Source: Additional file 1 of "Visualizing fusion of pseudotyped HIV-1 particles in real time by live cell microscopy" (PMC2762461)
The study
The authors make HIV-1 particles carrying the envelope protein (Env) of ecotropic murine leukemia virus, tagged with YFP, and the HIV-1 matrix protein (MA), tagged with mCherry. They fix the particles to fibronectin-coated glass, let target cells settle on top, and follow the two labels by live microscopy to study how the virus enters.

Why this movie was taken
It is the brightfield view that goes with two fluorescence movies of the same experiment (Env.YFP and MA.mCherry channels). It shows a DFJ-8 cell, from a DF-1-derived line carrying the mouse receptor for this envelope, on glass coated with the double-labelled particles. No fluorescence is shown here, so neither viral label can be read. Single panel, no printed clock or scale bar. Imaging started when the cell attached to the glass (time 0); 1 frame per minute over 20 minutes, 20 frames, live imaging at 37 °C.

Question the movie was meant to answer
Where is the cell on the coated glass, and what are its outline and shape at each time during the recording?

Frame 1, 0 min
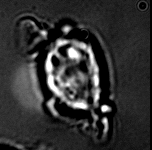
The DFJ-8 cell has just settled on the glass and is starting to spread, which brings its underside against the immobilised virus. It is an avian fibroblast-type cell made to carry the mouse receptor for ecotropic Env, the amino acid transporter mCAT-1. From other work, Env binding to this receptor leads to membrane fusion, in many cell types after uptake and cathepsin cleavage in endosomes (PMC3523128). Env then stays in the membrane it fused with while the core enters the cytoplasm, so separation of Env.YFP from MA.mCherry can report fusion. Neither label is visible here; this view shows only where the cell could be meeting particles.

At time 0 most of the cell is still a tall, elongated body, its steep edges refracting light into a bright rim and dark surround. The cell already reaches out at opposite ends: a broad, thin, fan-like protrusion with a curved margin at one end, and a narrower, blunt process at the other. A smooth bright zone beside one flank has no margin or granules of its own, so it is probably uneven illumination and should not be read as a lamella. The granular interior probably holds vesicles and organelles, but the nucleus cannot be identified confidently. Adhesion to fibronectin through integrins, with actin pushing the edge outward, would be expected to widen the contact area. The edge of what is probably a neighbouring cell lies nearby.

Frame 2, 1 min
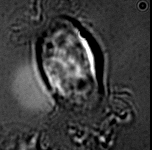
The DFJ-8 cell is flattening onto the coated glass and pushing thin sheets outward from both ends. The bright refractile rim that enclosed the body now survives mainly along one flank. The lower end has lost its steep boundary and grades into a thin, low-contrast lamella, edged by lumpy, high-contrast folds and fine curved lines that are probably ruffles. At the opposite end, the compact fan has given way to faint, wispy margins.

Branched actin growth at the edge, held by new integrin–fibronectin adhesions, could drive this by drawing cytoplasm from the rounded body into flat sheets, bringing more receptor-bearing membrane near immobilised virus. So large a change within a minute is fast, and a focus shift may exaggerate the loss of rim contrast, but not the new outline.

The smooth bright zone beside the flank stays put while the cell reshapes, as illumination would.

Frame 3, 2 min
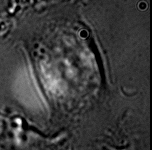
The DFJ-8 cell is still collapsing from a tall body into a flat one, and spreading remains strongest at its two ends. The steep rim along the flank beside the smooth zone has thinned to a fine, nearly straight edge that has moved outward. The opposite flank keeps a narrower dark band, so that side is probably still the steepest. Thin, low-contrast sheets now run well beyond the granular centre at both ends, with lumpy, probably ruffling folds at their far margins.

Straight flanks between broad ends would fit actin-driven protrusion at the ends, with contractile actin bundles holding the sides taut between adhesions, though neither is labelled. The flattening cytoplasm now shows more internal detail, including a cluster of round dark granules, possibly lipid droplets or vesicles. A paler central area may be the nucleus, but its boundary is unclear. The larger footprint probably brings more receptor-bearing membrane close to immobilised virus; binding and fusion cannot be seen here.

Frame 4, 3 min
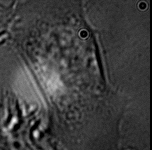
The DFJ-8 cell keeps flattening, and its contents are spreading into a broader, thinner layer. Along the steeper flank the dark refractile band has narrowed and shortened, so that side is losing height too. Granular cytoplasm now grades gently into both end sheets, and near the lower end the lumpy folds and curved line beside that flank have given way to a faint, smooth margin, as if ruffles had settled into a lamella or moved on. The tight granule cluster is no longer distinct, through rearrangement or a focus change.

The opposite flank has stayed straight and hardly moved since 2 min, so spreading on that side has paused. The fine parallel lines now hugging it are probably diffraction from its edge, because the steep flank carries lines with the same spacing; they do not report actin bundles. The steep flank's edge curves inward above its straight part, as membrane does when tensioned between adhesions.

The largest change lies beyond the straight flank: thick folds have become finger-like ridges reaching over the bright zone. These are probably ruffles or retracting folds, but whether they belong to this cell or a neighbour is unclear, so the footprint is uncertain there.

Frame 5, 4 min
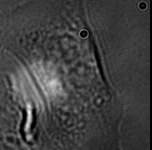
The DFJ-8 cell is still flattening, but the most active remodelling is now in the folded membrane beyond the straight flank. The cluster of finger-like ridges there has given way to one thick, wavy ridge, with low, granular material beside it. The folds at the upper end have also faded into a smooth, thin area. Ruffles collapsing or merging as their membrane is drawn into flat sheets would fit, though retraction of a neighbour's edge remains possible.

The straight flank has bowed and edged slightly outward. The lines closest to it keep the spacing of edge diffraction, but wavier streaks farther out run on from the ridge, so part of the bright zone is probably crossed by low membrane pleats of this cell or a neighbour.

On the steep flank, the inward notch has smoothed out while the rest of that edge holds its position, and the persistent dark band suggests that side remains tall. Granules reach farther into the lower sheet, and a ring-like body, probably a vesicle, stands out near its margin.

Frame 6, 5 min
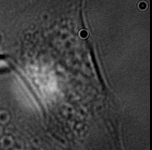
The DFJ-8 cell's straight flank steps outward by about a tenth of the body's starting width, the first large advance on that side since it straightened. At the same time its surrounding folds clear: the thick wavy ridge beyond it has vanished within a minute, and most of the streaks have gone too, leaving only edge-diffraction lines along the margin. Such rapid loss fits short-lived ruffles or membrane folds, whose membrane may be feeding the advance. A new thick, refractile fold meets the flank's upper end, but whether it is the same membrane displaced, a new ruffle or part of a neighbour is unclear.

The bright zone has stayed fixed and now spans both sides of this edge, as uneven illumination would.

The opposite, steep flank has shifted inward by about half that distance and keeps its dark band, so the free side is withdrawing while still tall, probably under actomyosin tension. Below it, fine lines parallel to the edge mark the thin sheet; they may be pleats or edge diffraction. Granules regroup nearer the cell centre.

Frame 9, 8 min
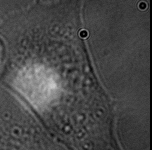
The DFJ-8 cell is now flattening while shifting sideways: one flank advances as the free flank withdraws. The advancing flank moves outward step by step, by about a seventh of the body's starting width between 5 and 8 min, and now encloses nearly all of the fixed bright patch. The steep free flank lost most of its dark refractile band between 5 and 6 min and is only a thin line by 8 min, while its edge slips inward by about a tenth of that width. Protrusion on one side with contraction or weak adhesion on the other would give this net widening.

Below the free flank, the fine lines resolve into one scalloped edge: a concave arc meets the flank at a corner that has itself drawn inward and ends in a short spike by 8 min. This fits contractile actin pulling the membrane inward between adhesions.

The thick fold beside the advancing flank is gone by 6 min, and a smooth, rounded outline lies there by 8 min, possibly a neighbour or a bleb. Granular material beyond this flank may also belong to a neighbour, so the line could be a cell–cell border. Larger round bodies, probably vesicles, stand out in the lower cytoplasm; their contents are unknown.

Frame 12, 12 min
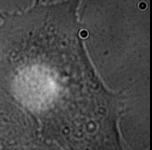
The DFJ-8 cell is now mostly flat, and its spreading has shifted from collapse of the body to local work at the edge. The free flank hardly moves until 11 min. By 12 min its margin is a deeper concave arc, and the single spike at its corner has become a fan of fine fibres pointing outward. These fibres cross ground that the cell's ruffled edge covered at 1–2 min and from which the corner later withdrew, so they are more likely retraction fibres, membrane strands left attached as an edge pulls back (PMC11081009), than new filopodia. Below the fan, the margin has crept slightly outward.

On the opposite side, the tall border line keeps moving outward, fades, and by 12 min breaks into a short, beaded edge with granular cytoplasm on both sides, probably a flattened overlap with a neighbour. The rounded outline there turned strongly refractile at 9 min, shrank and had gone by 12 min, so a settled, flat neighbour is unlikely to explain it; a transient bleb or passing rounded cell fits better.

At the upper end, a ruffled margin borders a smooth, thin sheet; it has stayed in the same place since about 6 min and is sharper at 12 min. A focus shift at 12 min probably helps reveal it and the fibres, which may have been present earlier.

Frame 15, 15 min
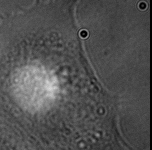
The DFJ-8 cell is pulling in its free edge at the upper end while the rest of its margin nearly holds. Above the concave flank the beaded margin smooths into a single curve and withdraws steadily, by nearly a tenth of the body's starting width from 12 to 15 min. The flank itself slips inward only slightly. Actomyosin pull against unevenly strong adhesions would give such local withdrawal.

At the corner below the concave flank, the fibres form a crisp, parallel fan at 13 min, then fade by 15 min without changing position, as anchored retraction fibres would; focus drift softens other fine detail too, so their loss is not certain. A second line now runs just inside the arc, possibly an actin bundle, the step to thicker cytoplasm or an optical fringe. Granules stay behind a smooth upper zone, as expected of an organelle-poor, actin-rich lamella.

On the opposite side, the short border shifts, fragments and disappears by 15 min, so the outline there cannot be drawn confidently. One large vesicle-like body stays nearly still near the corner; others rearrange lower down, perhaps by transport. Their contents, including any virus, remain unknown.

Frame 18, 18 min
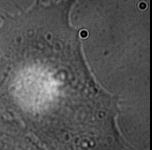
The DFJ-8 cell keeps pulling its free edge gently inward. The upper margin withdraws a little farther over 15–18 min, more slowly than before, and now forms a deep arc ending in a sharp kink partly hidden by a fixed out-of-focus speck. The concave flank and the arc below the corner also draw back slightly, while the corner stays put. Actomyosin tension pulling weakly attached membrane between firm integrin adhesions would produce this scalloping.

The corner fibres are clear again by 16 min in the same places, so their fading at 15 min was probably focus drift. Their fixed position beside a withdrawing edge fits retraction fibres.

Inside, two large vesicle-like bodies low in the cell have steadily converged until nearly touching, which suggests transport, though no merger is visible. A few round granules stand out along the inner border of the smooth upper zone, which otherwise stays free of them. On the opposite side, a linear border reappears at 16 min, farther out than at 11 min, and then breaks up, leaving that outline unresolved.

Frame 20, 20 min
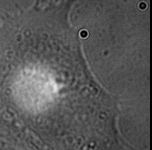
The DFJ-8 cell ends the recording flat and nearly settled, its free edge held in shallow arcs by what is probably a balance of actomyosin pull and integrin adhesion. Neither the upper margin nor the long concave flank moves measurably after 18 min, so the earlier retraction has stopped or become very slow. Below the corner, the sharp hook in the margin relaxes into a smoother curve, as if tension there were being redistributed. The corner fibres remain in place to 20 min, only slightly fainter, which fits strands firmly anchored to the glass.

Inside, the cytoplasm keeps moving. A ring-like body beside the bright patch, clear since about 14 min and possibly a vesicle or a nucleolus, loses its outline at 20 min, and the upper granules rearrange. The two large vesicle-like bodies stop converging and shift together while remaining separate, so they have not visibly fused.

The free edge therefore gives a usable limit for locating virus in the fluorescence movies. The opposite border remains unresolved, and viral uptake or fusion cannot be judged here.

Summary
The DFJ-8 cell spreads over fibronectin, bringing more of its underside, probably including receptor-bearing membrane, close to immobilised virus. In other fibroblasts, integrins grip the fibronectin, branched actin pushes the edge outward and actomyosin pulls back; none of these is labelled here. At 0 min the cell is a tall, refractile body with protrusions at both ends. By 1–3 min it has flattened into thin, granular sheets, and large folds beside one flank rearrange and disappear by 6 min. From 4 min that flank advances outward, while the free flank on the other side withdraws, more slowly, and loses its dark band mostly between 5 and 6 min; the cell therefore widens and shifts. From 8 to 11 min the free flank nearly rests. Fine fibres, probably retraction fibres, are clear at its corner from 12 min, and the upper margin withdraws from 11–12 min until 18 min, then stops. From other work, receptor-bound Env drives membrane fusion, often after endosomal uptake (PMC3523128); neither step is visible here.

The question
The movie answers this partly. At 0 min it is clear: the body is compact and elongated, with a bright rim and a protrusion at each end. From 1 min the cell is flat and spread, and its ends increasingly leave the field, so its full outline is never seen again. The free flank can be followed throughout: nearly straight and steep at 3–5 min, thin and farther inward by 8 min, a concave arc by 12–15 min, and scalloped by 18–20 min, with a short gap at the fixed speck. The opposite border moves outward and is clear from 3 to 11 min, then breaks up, reappears briefly at 16 min and is unresolved at 20 min. A neighbour probably overlaps it: in the companion Env.YFP movie, diffuse signal lies on both sides of this border. Cell area cannot be measured reliably.

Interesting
1. The cell flattens mostly within the first 1–3 min, unevenly, with the free flank staying tall until after 5 min. In other fibroblasts the fast phase of spreading takes 5–20 min (PMC6310885), so stored membrane folds may unfold quickly here, or contact may have begun before the recording. I am confident of the shape change, less of the rate, because focus may shift. Faster imaging with a membrane dye and interference reflection, with and without myosin inhibition, would test it.

2. The cell gains ground on one side while losing it on the other: between 2 and 8 min one flank advances by nearly a third of the body's starting width as the free flank withdraws by about half as much. From 12 min the free edge pulls in between a corner that stays put and bears fine, stationary fibres over ground the cell had covered earlier. Strong adhesions may anchor contractile arcs there. I am confident of the geometry, moderately of the cause. Live paxillin and actin markers, plus laser cutting of the arc, would test it.

3. Large vesicle-like bodies stand out inside the flattened cell, the first ring-like one at 4 min and several by 6–8 min, and two converge by 18 min. They could be macropinosomes, and so a possible viral uptake route, but confidence is low: their origin was not seen, and flattening alone could reveal existing vacuoles. Fluorescent dextran uptake, EIPA treatment and alignment with the Env.YFP and MA.mCherry movies would test this.

